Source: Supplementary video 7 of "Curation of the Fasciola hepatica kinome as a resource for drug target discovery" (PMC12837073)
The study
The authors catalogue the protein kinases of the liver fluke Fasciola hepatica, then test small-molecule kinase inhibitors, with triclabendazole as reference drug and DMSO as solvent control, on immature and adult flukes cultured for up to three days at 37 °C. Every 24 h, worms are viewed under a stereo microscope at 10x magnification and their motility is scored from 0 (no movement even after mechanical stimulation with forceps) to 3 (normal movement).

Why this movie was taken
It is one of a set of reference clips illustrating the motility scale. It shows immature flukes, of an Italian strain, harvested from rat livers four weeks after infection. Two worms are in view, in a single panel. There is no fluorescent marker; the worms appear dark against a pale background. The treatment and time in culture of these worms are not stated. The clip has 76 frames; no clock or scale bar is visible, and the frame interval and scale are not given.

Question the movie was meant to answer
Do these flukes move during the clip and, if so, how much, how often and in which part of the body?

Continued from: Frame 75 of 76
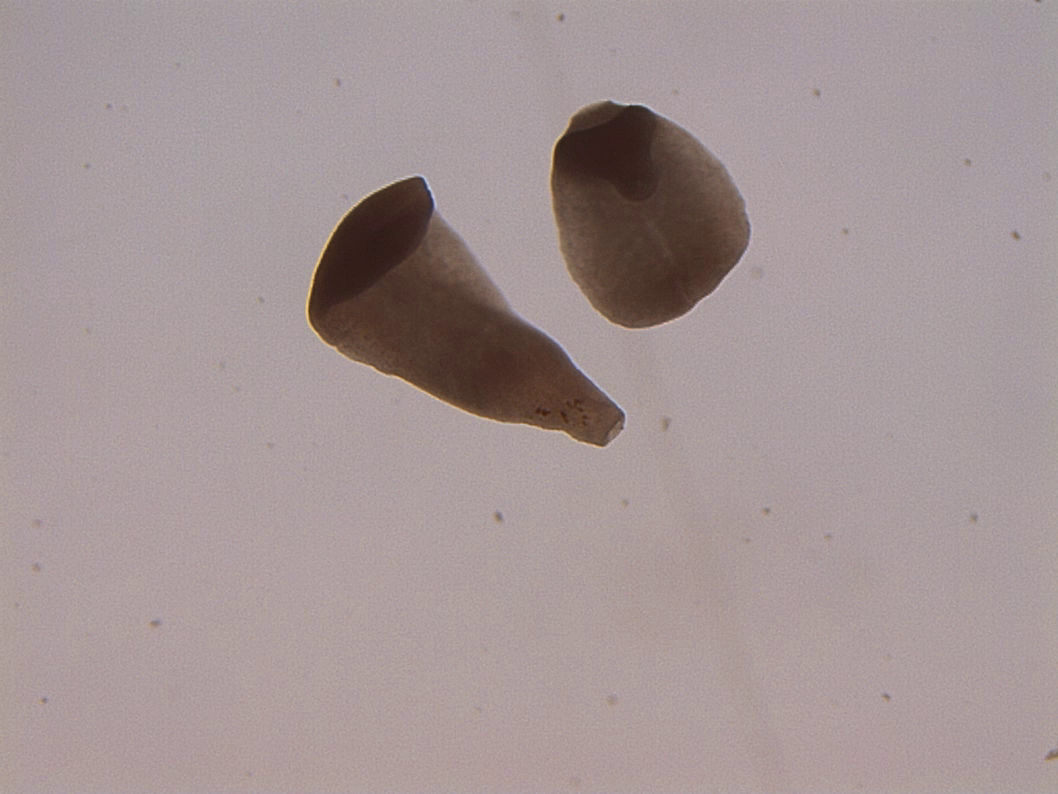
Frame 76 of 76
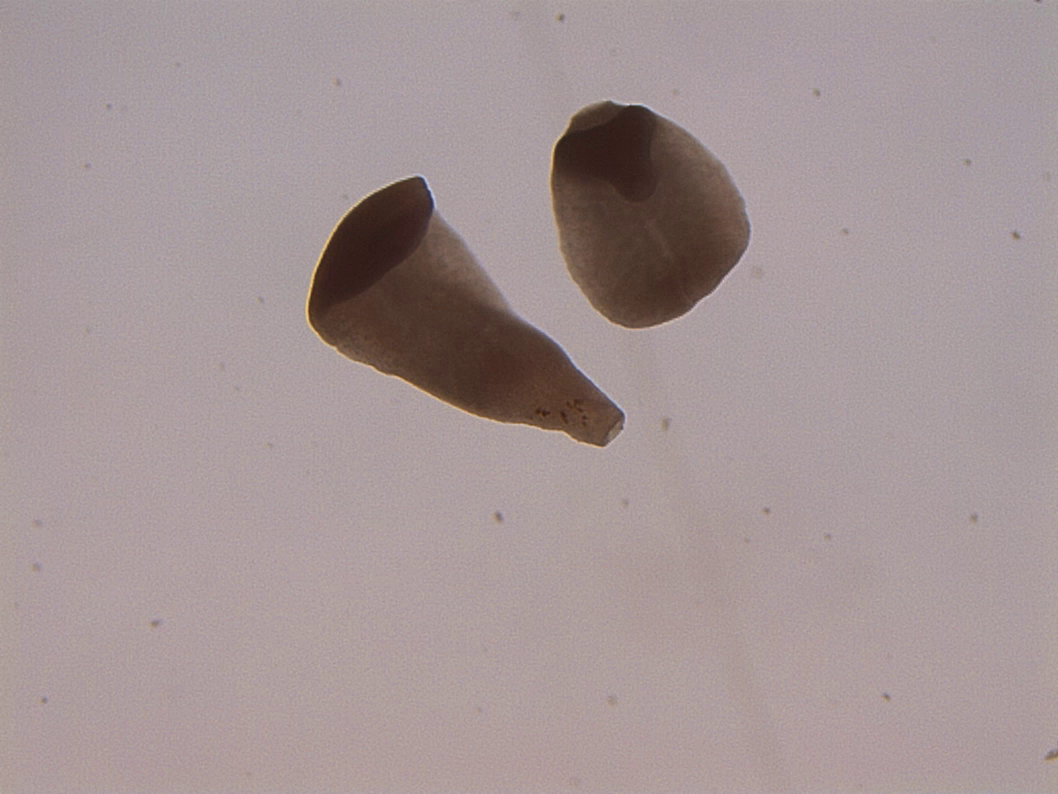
Neither fluke moves clearly over this last single-frame step. The elongated worm's anterior cone keeps its lean away from the rounded worm, and the rounded worm's flap rests close to its starting reach. Texture is redrawn across the whole field, so the small differences in flap tip and cup do not report muscle.

Across the clip both worms have moved, weakly and only at the presumed anterior end. The rounded worm extended or swung its cone over the trunk and withdrew it three times. The elongated worm bent its cone toward its neighbour twice clearly, swung it the other way twice, and shifted its tip slightly in and out. No contraction wave crossed either trunk, and neither worm travelled. Both outlines stay intact.

Nerve and muscle at the anterior end therefore probably still work in both worms, which argues against death. The weakness of the trunk could lie in nerve signalling, muscle or energy supply, and with treatment unstated none can be singled out.

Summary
In *Fasciola* generally, circular and longitudinal muscle beneath the tegument reshape a soft, incompressible body under nervous control, lengthening, shortening or bending it. Here both immature flukes move, but only weakly and only at the presumed anterior end, while their trunks stay still from frame 1 to 76.

The rounded worm bends its folded flap, probably its anterior cone, over the body in three strokes. It advances from about frame 5, reaches furthest at frames 13 and 14, eases, and withdraws at frames 25 to 28. A brief second stroke runs from about frame 42 to 50, ending in a swing to the opposite side. A slow third stroke builds from about frame 51, peaks near frames 64 to 68 and is withdrawn by frame 72. The largest advance is about a sixth of the flap's width and the full sideways swing about a fifth. The crest of the fold is drawn in during each stroke and moves back out after it, only partly after the third, so the bend itself tightens and loosens.

The elongated worm sways its anterior cone. It leans toward its neighbour around frames 19 to 20 and, most strongly, 33 to 35, slightly the other way around frames 45 to 46, faintly back around frame 64, and away again at the end. The whole sway covers about a fifteenth of the cone's width, and the tip shifts in and out by less than one per cent of body length. Its gut specks are carried with the wall. Both outlines stay intact. Frame interval and treatment are unknown, so neither speed nor cause can be given.

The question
Yes, both flukes move, very little and intermittently, at the presumed anterior end. The rounded worm makes three small strokes in 76 frames; the elongated worm makes two clear bends one way and two smaller swings the other. Neither travels, and no contraction wave crosses either trunk. The movements reverse, are local, and occur at different times in the two worms while debris in the dish stays still, so dish movement or settling does not explain them. In the same set's clip of dead immature flukes, the outlines only drift slowly one way, with almost no reversal, whereas flukes with normal or moderately reduced motility deform many times more than these. Motility is thus severely reduced but not absent, in keeping with a score of 1, described in earlier work with the same kind of assay as minimal and sporadic movements (PMC7779637). No forceps test is needed to rule out 0, because both worms move unprompted.

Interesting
First, the remaining activity is confined to the presumed anterior end in both worms. In other trematodes this region has the denser body-wall muscle and drives locomotion, while the hindbody contracts faintly (PMC4571110), so it may simply be the last part to fall silent. Alternatively, local nerve function near the head ganglia may outlast that of the trunk. Confidence is moderate. Recording worms through the onset of paralysis, then adding serotonin, which excites movement in the related fluke *Schistosoma mansoni* (PMC3894222), would test whether trunk muscle can still be driven.

Second, both worms hold folded or curled postures while their tips move. The trunk could be in sustained contraction, as in spastic paralysis, or passively curled. The movie cannot decide. Gently unfolding the worms to see whether they recoil, and adding a muscle relaxant, would separate these.

Third, in the rounded worm's first and third strokes the final withdrawal takes only about four frames, while the advance takes ten or more. Fast release of a bend, or a stronger longitudinal pull, could explain this, but image redrawing near frame 25 may sharpen one of the two. Confidence is low. Longer uncompressed recordings with edge tracking would test it. The specks in the elongated worm, perhaps haematin from digested blood, move only with the surrounding wall, so no independent gut movement is seen.

